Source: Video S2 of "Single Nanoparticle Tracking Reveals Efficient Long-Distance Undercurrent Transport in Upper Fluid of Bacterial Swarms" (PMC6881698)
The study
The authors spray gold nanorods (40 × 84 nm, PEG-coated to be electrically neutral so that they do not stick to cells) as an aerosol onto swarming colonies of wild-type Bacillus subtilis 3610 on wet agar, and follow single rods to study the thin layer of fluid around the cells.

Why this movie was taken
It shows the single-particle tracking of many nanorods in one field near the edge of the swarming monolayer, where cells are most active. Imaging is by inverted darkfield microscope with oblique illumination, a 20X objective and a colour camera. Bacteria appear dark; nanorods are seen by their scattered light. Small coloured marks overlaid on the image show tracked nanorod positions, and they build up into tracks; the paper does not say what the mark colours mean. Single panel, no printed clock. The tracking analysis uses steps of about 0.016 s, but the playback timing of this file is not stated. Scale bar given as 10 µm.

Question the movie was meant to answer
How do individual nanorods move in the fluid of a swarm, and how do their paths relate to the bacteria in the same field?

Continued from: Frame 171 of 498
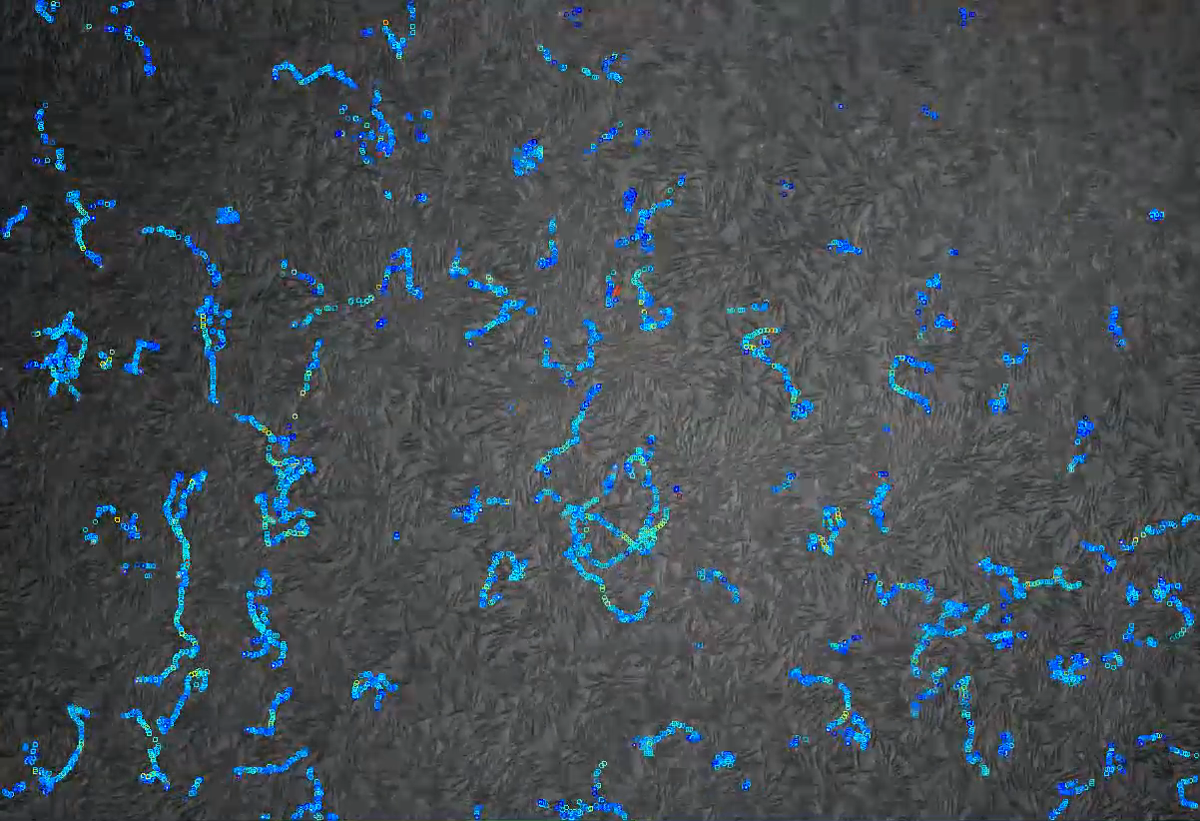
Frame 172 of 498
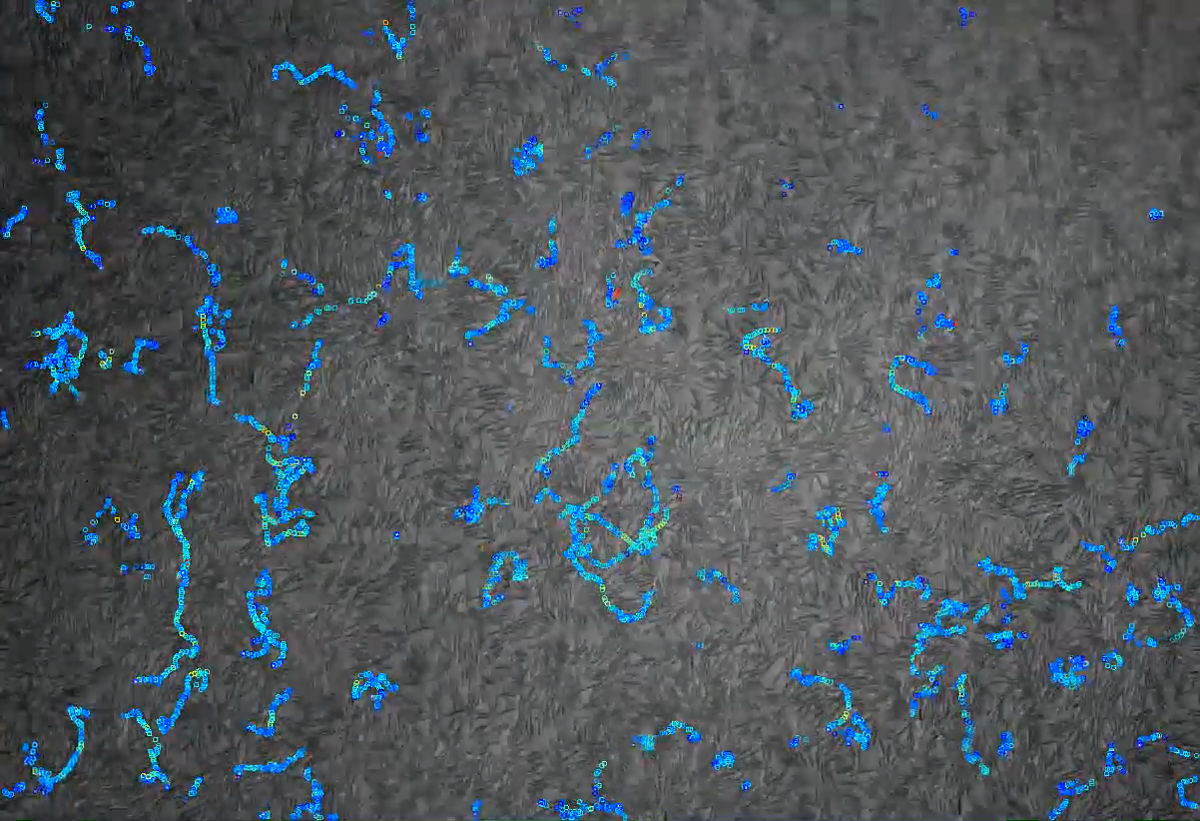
The swarm did not visibly change its stirring over this single step. Nearly all nanorod tracks keep their shape and end points, including the central loop and the rods edging toward the darker side of the monolayer, so neither renewed rotation nor a shared drift gains support. One step is too short to rule out either, since slow drift or diffusion would move a rod by only a small fraction of a cell length.

The one possible exception lies between two older tracks left of centre, where a faint, smeared band now spans a gap of one to two cell lengths. It may mark a rod carried across by local flow, but it is too blurred to count as a path until discrete positions appear.

The cells stay densely packed in differently aligned rafts. Their contrast changes across the field at once, a compression refresh, so it does not show them reorienting.

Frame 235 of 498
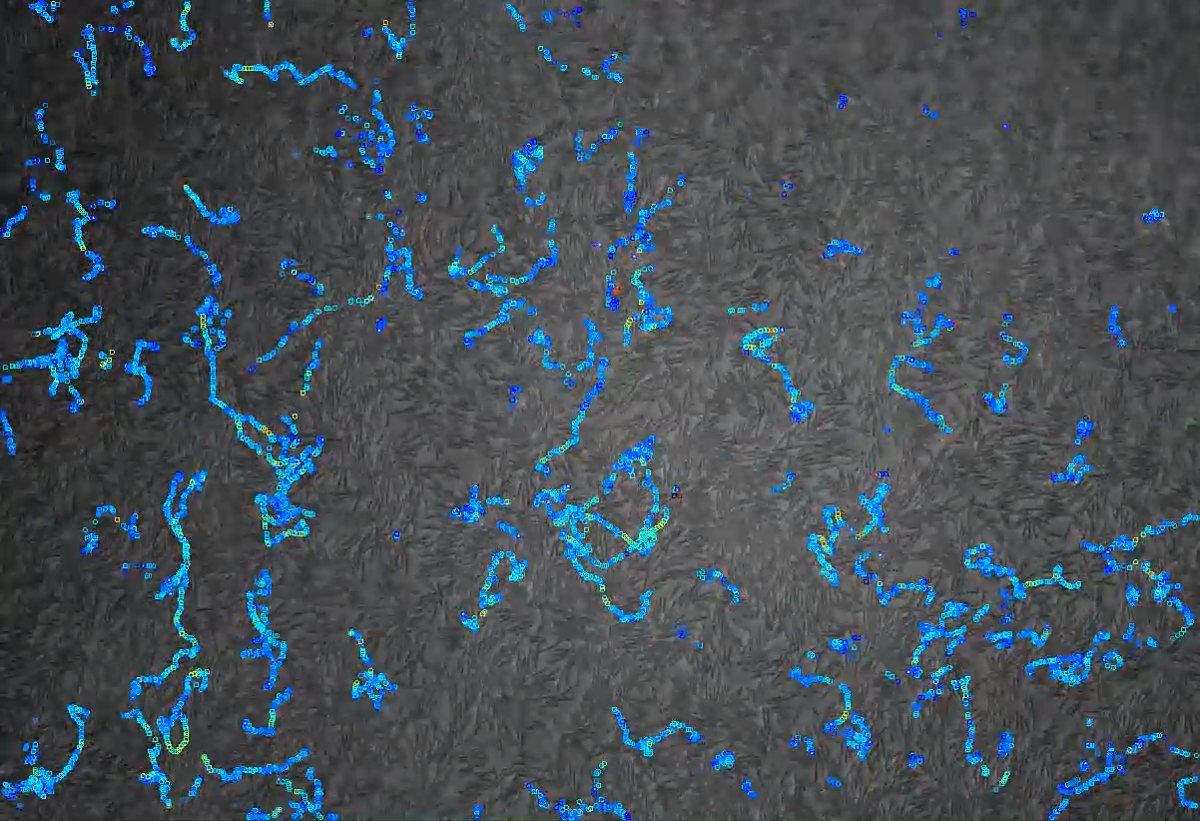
The swarm is again carrying nanorods out of places where they had lingered, which fits flow switching on locally as rafts shift. On the darker side, a rod that had long jiggled in a compact cluster leaves in a nearly straight run of about two cell lengths, and a similar cluster near the lower edge sends out a path too. Lasting attachment to the agar, which I allowed for at frame 171, is therefore unlikely for these two.

Nearby, the long straight track turns and advances beside an older path into a tangle of tracks. Recurrent flow, or a gap between rafts that stays open, could guide two rods similarly.

Many other tracks gain length toward the darker side, strengthening the case for weak shared drift, but some run the opposite way or across it, so local stirring persists. The central loop barely changes. The smeared band at frame 172 never became a path, so it was probably compression. The cells remain crowded, with no swimmer traceable to a run.

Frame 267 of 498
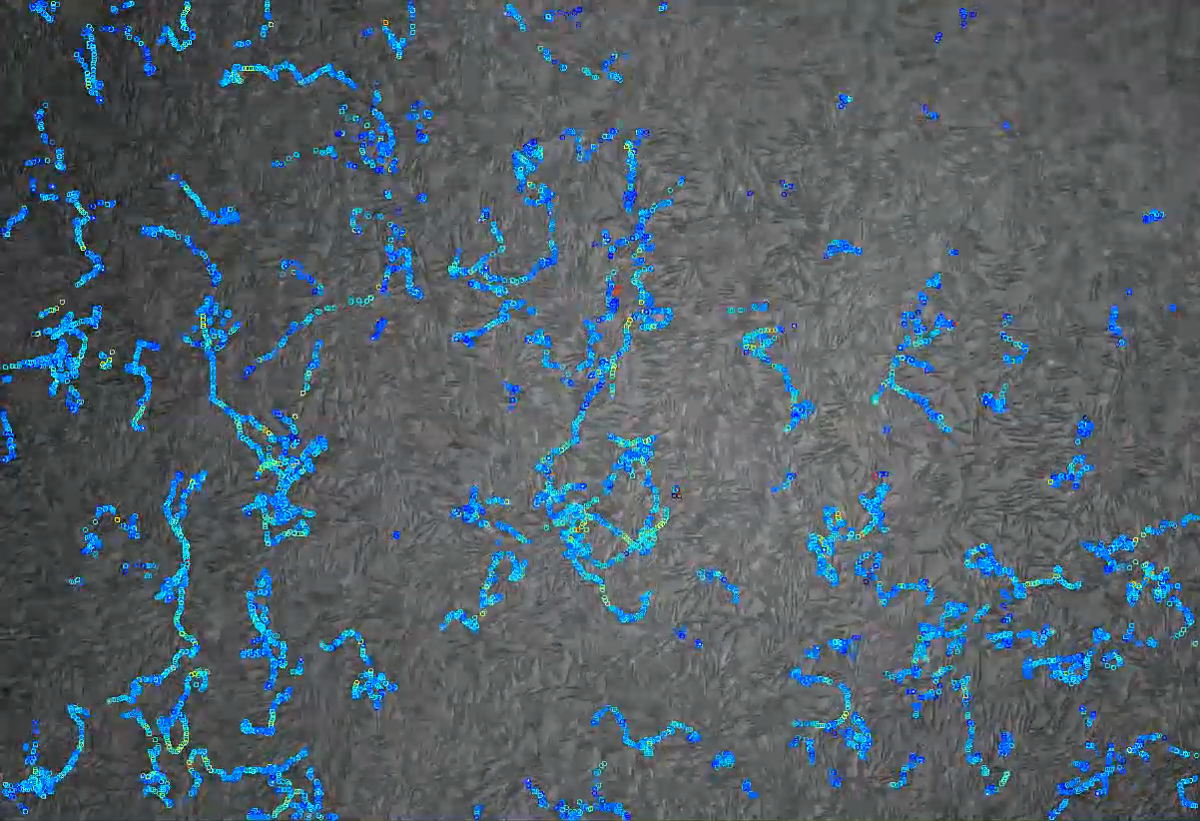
The swarm's nanorods now share a bias toward the darker side of the monolayer, with local stirring on top. The rod that left its cluster at frame 235 no longer runs straight: it arches over and turns back through about one more cell length. Roughly ten cell lengths away, near the lower edge, another rod bends over in the same sense. Several others far apart extend that way too, each by about a cell length. Similar turns so far apart are hard to ascribe to one passing cell.

Stage motion does not explain it. Two marked spots, probably particles stuck to the agar, have stayed within a fraction of a cell length since the start, and in the unmarked companion movie of the central field the cells show no matching net drift. A slow flow of the film past the cells, or several local flows that happen to agree, remains possible.

Not every rod complies. One near the loop edges the opposite way, and compact clusters stay put, so the bias is not uniform. Marks thicken on the loop's near rim, where the long track above now meets it, without renewed circulation. The cells remain crowded, and none can be matched to a path.

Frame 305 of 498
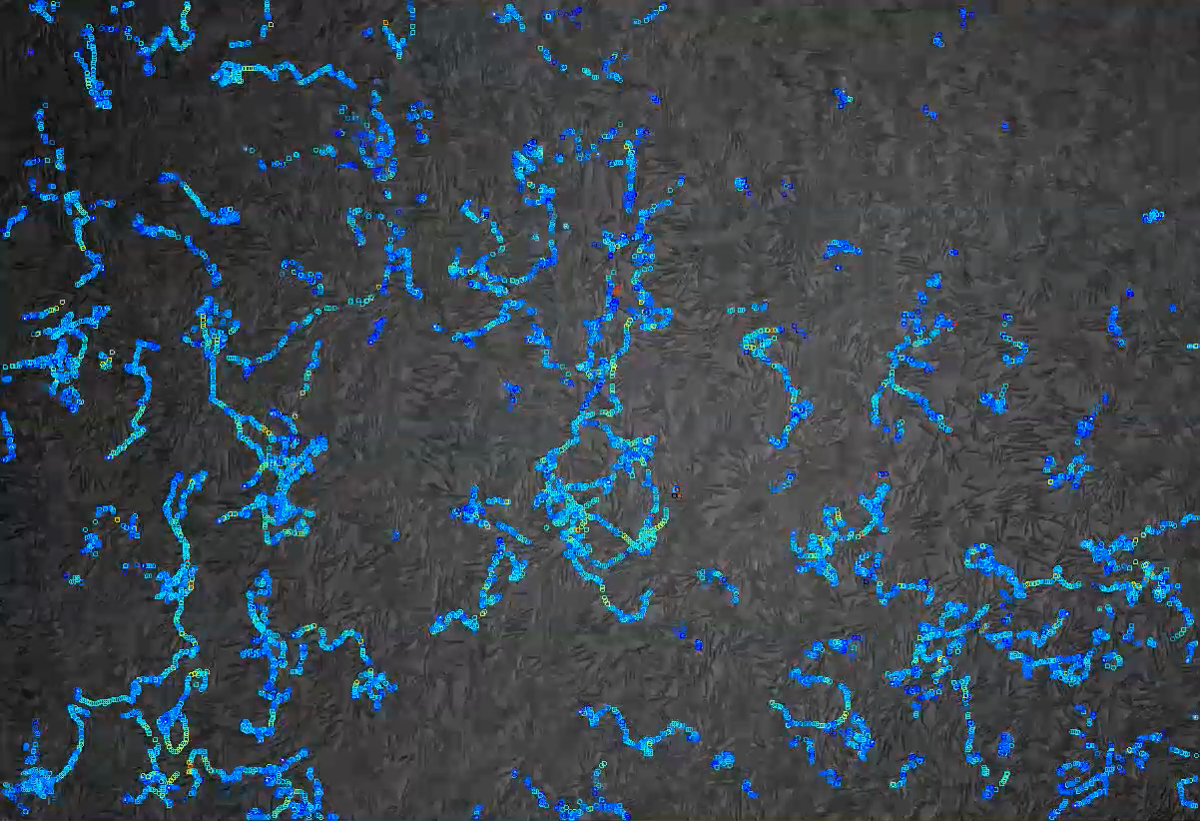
The swarm's nanorods show their clearest shared bias so far: nearly nine in ten of the tracks that moved appreciably went toward the darker side of the monolayer, with local stirring and diffusion bending each path. Rods on the darker side, in the centre and near the opposite margin all add roughly half to two cell lengths in that direction. The arching rod near the lower edge reaches a neighbouring path, and another track joins the one beside it. Slow film flow, as from draining fluid, could produce this, or several local cell-driven flows that happened to agree. Stage motion could not, because two marked spots, probably stuck to the agar, stay put, and the cells of the central field show no net drift in the companion movie.

A few rods still head mostly crosswise, including two on the brighter side, so cell-driven flow or diffusion must add to the bias.

At the central loop, a rod leaves its cluster and gradually closes the upper rim while moving with the bias. The finished outline is therefore pieced together from several rods at different times. Cells round the rim no longer circulate in the companion movie, so this last side reports no vortex, although the earlier rotation, shared by rods and cells, still stands.

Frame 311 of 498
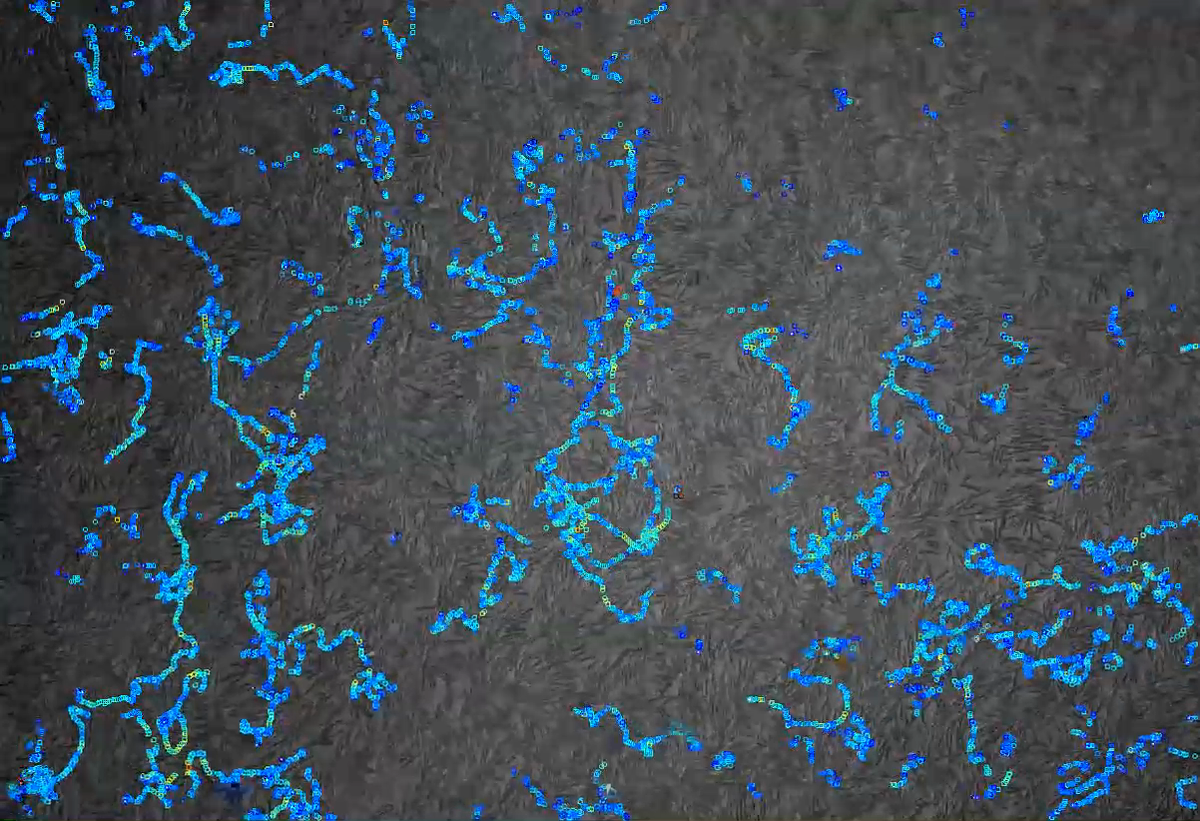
The swarm's film is probably pushing one nanorod locally, on top of the slow current most rods share. In the lower, brighter part of the monolayer, the free arm of an arc-shaped track lengthens by nearly one cell length toward the darker side, in a few well-spaced steps that keep the same heading. Over the same short interval, other track ends that advance, including one in the next region toward the darker side and several beyond the centre, mostly gain a fraction of a cell length in roughly that direction.

Uniform film or stage drift would move every rod equally, so this rod's extra displacement points to a nearby flagellar jet or moving raft, though a lucky Brownian run could add to it. The common heading keeps weak shared drift plausible.

The central loop does not visibly change, so it gives no new evidence of rotation. The cells stay crowded in differently aligned rafts, and no swimmer can be matched to the faster rod.

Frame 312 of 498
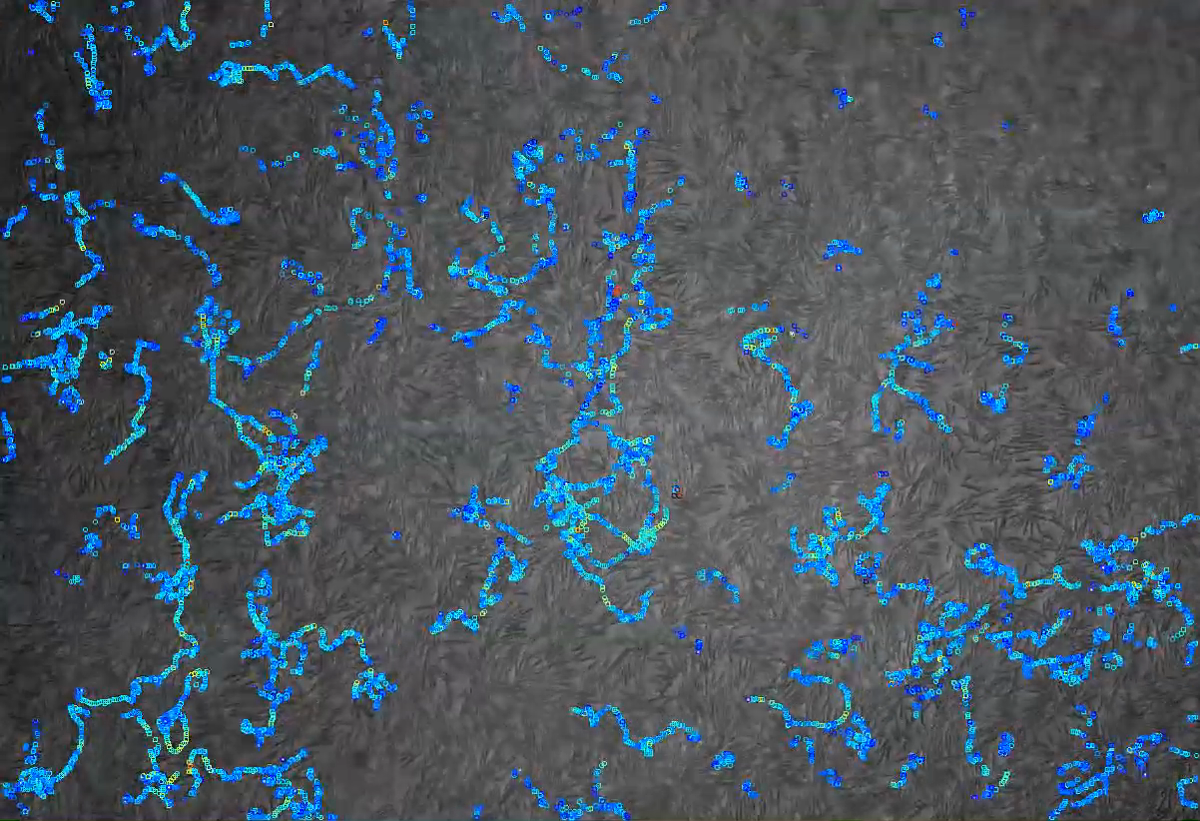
The swarm did not visibly change its stirring over this single step. Nearly all nanorod tracks keep their shape and end points, including the central loop and the rods that had been edging toward the darker side of the monolayer, so neither the shared drift nor local rotation gains or loses support. The rod on the free arm of the arc-shaped track adds almost nothing, but its well-spaced positions persist, so its earlier run was not a compression artefact. Whether the push on it has ended cannot be judged from one step.

Near the lower edge, a blurred stretch of track resolves into discrete positions leading to a small cluster. This is probably a compression refresh revealing a path already laid down, rather than a nanorod carried there now.

The cells sharpen at the same moment and remain densely packed in differently aligned rafts, which confirms continued crowding but does not show them reorienting.

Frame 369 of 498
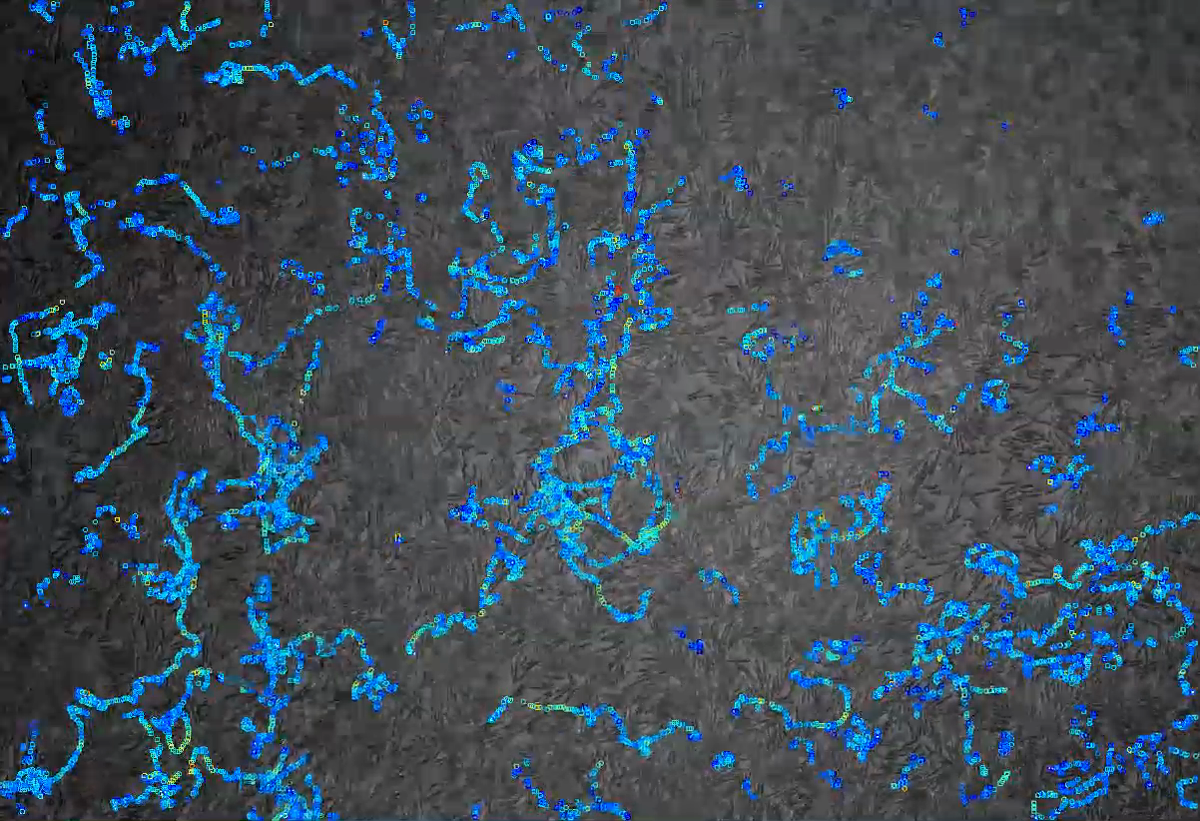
The swarm's film keeps most moving nanorods creeping toward the darker side of the monolayer, while local pushes act on individual rods at different times. Near the lower edge, one rod runs two to three cell lengths that way, fast at first and then slowing. Below the loop, another stays nearly still until late, then moves about a cell length. Uniform stage drift would speed up and slow both together, so passing rafts or flagellar jets probably add to the shared current, although diffusion also scatters the timing.

The rod on the arc-shaped track now gains only about half a cell length, so the push inferred at frame 311 has probably faded. Two rods break from the shared heading: one above the loop moves crosswise and hooks over, and one at the darker margin turns sharply and runs about three cell lengths crosswise.

The loop shows no clear renewed circulation. The cells remain crowded, and no swimmer can be matched to these paths. Some older marks blur out with compression, so missing track is not rod loss.

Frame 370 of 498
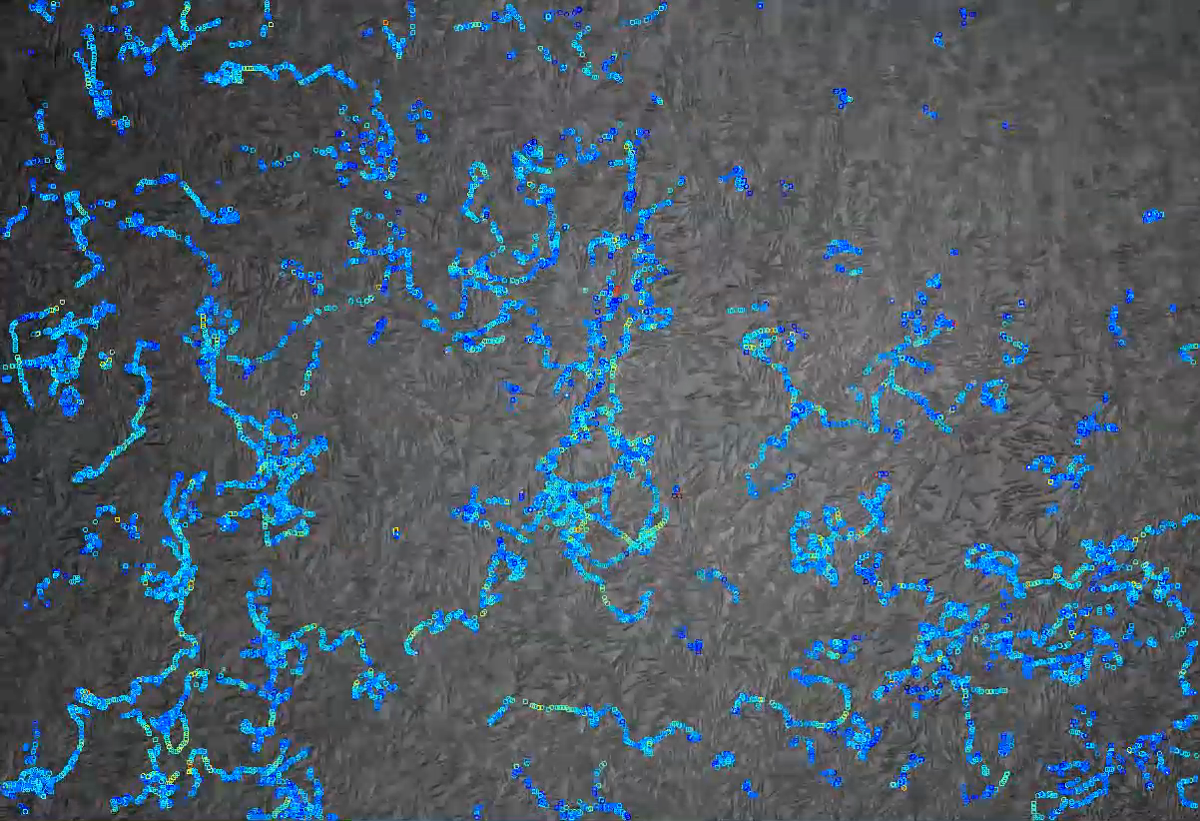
The swarm did not visibly change its stirring over this single step. Nanorod tracks keep their shape and end points, including the hook below the central loop, the long run near the lower edge and the arc-shaped track, so the slow shared drift and the local pushes neither gain nor lose support.

Between the loop and the brighter side, a broken, smeared stretch of track resolves into closely spaced positions running several cell lengths from a hooked end to a junction with two other paths. A nanorod is unlikely to have covered that distance in one step, so this is probably older transport revealed by a compression refresh. The close spacing suggests gradual carriage with small turns, as slow flow plus diffusion would give. The junction may be two rods crossing the same place at different times, so it need not mark a branching flow.

The cells sharpen at the same moment and remain densely packed in differently aligned rafts; their movement cannot be judged from this.

